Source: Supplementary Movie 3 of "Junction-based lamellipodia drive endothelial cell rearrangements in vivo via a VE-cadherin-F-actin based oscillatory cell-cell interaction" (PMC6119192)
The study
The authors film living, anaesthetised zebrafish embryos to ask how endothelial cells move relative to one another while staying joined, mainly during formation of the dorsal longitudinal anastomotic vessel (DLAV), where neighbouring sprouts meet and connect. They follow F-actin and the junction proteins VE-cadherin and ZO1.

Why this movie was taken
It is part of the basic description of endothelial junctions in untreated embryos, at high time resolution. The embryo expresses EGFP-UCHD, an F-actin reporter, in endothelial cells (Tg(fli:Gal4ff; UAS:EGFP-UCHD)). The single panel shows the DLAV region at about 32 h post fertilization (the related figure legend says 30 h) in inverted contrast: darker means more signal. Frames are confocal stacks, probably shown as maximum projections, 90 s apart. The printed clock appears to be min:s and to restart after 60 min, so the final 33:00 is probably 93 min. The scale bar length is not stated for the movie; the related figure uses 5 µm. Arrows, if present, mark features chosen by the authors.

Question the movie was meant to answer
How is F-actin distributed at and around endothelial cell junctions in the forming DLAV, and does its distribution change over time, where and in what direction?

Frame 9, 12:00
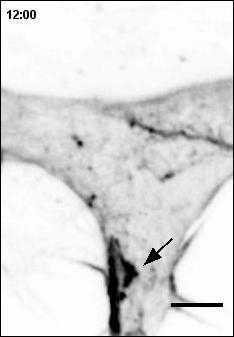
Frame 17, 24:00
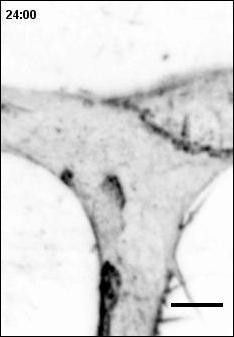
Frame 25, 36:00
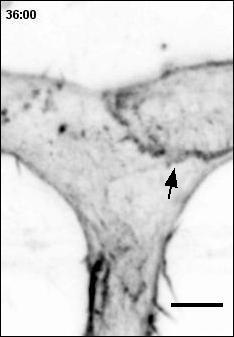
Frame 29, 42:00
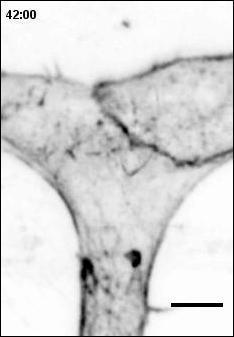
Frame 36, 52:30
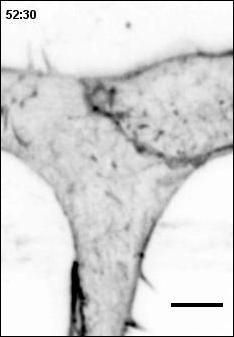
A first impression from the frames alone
Successive rounded actin-rimmed compartments, some stacked along the stalk and several capped on their dorsal side. Seen: a dense arc caps an elongated, slightly actin-richer domain at 24:00. At 25:30 this domain fades while a second dome with a dense cap sits directly ventral to it. At 31:30 a small ring, a large round outline and further loops are stacked along the stalk. Capped domes recur at 34:30 and a dorsal crescent at 45:00. Known: zebrafish endothelial lumens can expand by blood-pressure-driven inverse blebs that retract behind transient cortical actomyosin, and vacuole-like compartments have also been proposed. Inference: the dorsal bias and axial stacking suggest apical membrane pushed up from an expanding stalk lumen, with actin recruited at the far end. Not all arcs fit: some at the branch point before 24:00 open in other directions.

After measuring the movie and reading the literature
Actin-rimmed bubbles in a zebrafish vessel sprout
In one young zebrafish vessel, short-lived actin-coated bubbles appear inside the stalk and a brighter, smooth-edged region later spreads up it, which fits (but does not prove) blood pressure pushing a new hollow channel forward, a process already described in such vessels.

As a sprout becomes a vessel, its cells must open a hollow channel inside a nearly solid cord. The tests that would show this here, a lumen dye or apical marker, depth, and lowered blood pressure, cannot be run on this movie. The proposed dorsal bias was tested and failed: in f15-31, 8 of 22 arcs were capped dorsally and 8 ventrally.

What is seen is real by eye, in one vessel. Thirty-six caps, domes or rings were scored between f4 and f46 inside the stalk and branch, away from both persistent junctions; they include every named case. The stated window is therefore too narrow. Frames are not repeated or spliced. Most structures change greatly within 90 s, so lifetimes are unknown. I have no valid noise threshold: the automatic finder missed obvious arcs, and the random-seed null saturated. Only 23 of 36 interiors were brighter than the area beyond the cap, so a darker domain behind each cap is not a rule.

A second feature points to a lumen. Over f25-55 the lower stalk is about 1.5 times brighter than above, and its edge moves dorsally (Spearman -0.72, 31 autocorrelated frames). At f44-45 a thin smooth line crosses the stalk. The fit is noisy and at f52-55 falls back to y~211-220, although by eye the front is higher then. Drift does not explain the advance. All 11 late arcs tested lie 5-25 px behind the fitted edge, a match that is partly circular and lacks a shuffled control. The stalk outline does not inflate steadily.

The best explanation, at about 65%, is inverse blebbing: pressure pushes luminal membrane into the cell, and an actin cortex re-forms on it. Membrane identity, lumen and pressure are all inferred. Actin-coated vacuoles are the main rival, because early rings are closed and unoriented; basal blebs and junction-bound pockets are less likely.

The source paper uses this movie for junction-based lamellipodia. Fig. 2, the searched passages and both supplements do not report the arcs. The nearest paper I opened, PMC7603353, describes inverse blebs with transient actomyosin in the same vessels; a review agrees, and the primary 2016 paper could not be opened. What remains new is small: bright actin on some forward caps, where low actin is reported, and a possible shift from unoriented to forward caps. No other supplied movie viewed could test it.

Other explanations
(1) Actin-coated intracellular vacuoles or macropinosome-like compartments: about 0.18. For: closed rings (f4, f22, f38), unoriented early arcs, bright interior in only 23 of 36 arcs. Against: later open caps continuous with a stalk-wide line. Projection cannot separate them.
(2) Basal blebs or ruffles seen face-on: about 0.09. For: the stack is probably shown as a projection. Against: only filopodia at the outline by eye; basal blebs reported with Marcksl1 overexpression, not wild type.
(3) Small junction-bounded luminal pockets or JBL: about 0.06. Against: away from both persistent junctions and gone within a frame or two; no junction marker.
(4) Imaging artefact: about 0.02. Against: no jumps or repeats, and arcs change independently of the junctions.

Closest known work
Nearest paper opened: PMC7603353 (Marcksl1, 2020; passages read). Same: zebrafish ISVs, inverse blebs of apical membrane during lumen expansion, repaired by transient actomyosin, pressure dependent. Differs: low actin at the wild-type lumen front, whereas several forward caps here are bright. 
PMC7291788 (review; passages read): blebs retract by new actomyosin cortex at the sides and persist at the tip. 
Primary source, Gebala et al. 2016 (PMC6485462): tried, not in open collection, so its actin images were not compared. 
PMC11550478 and PMC11564304 (passages read): same field, UCHD with apical/junctional reporters, local constriction of luminal pockets; no bleb account in the passages read. 
PMC9944300 (abstract only): inverse bleb model. 
Left as new: at most the unoriented early arcs and bright forward caps at one branch point.

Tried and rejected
First mask touched the frame border; widths meaningless, redone. Automatic ridge and circle detector missed obvious arcs (f17, f22, f31, f37) and picked up wisps; its orientation result discarded. Random-seed ring null saturated on arrows and junctions; 0 of 36 arcs exceeded its 95th percentile, so no significance can be claimed. Step fit is unstable before f25 and after f55 and noisy within. General dorsal bias tested and not found. Consistently brighter interiors tested and weak (23 of 36). Steady stalk inflation not found.

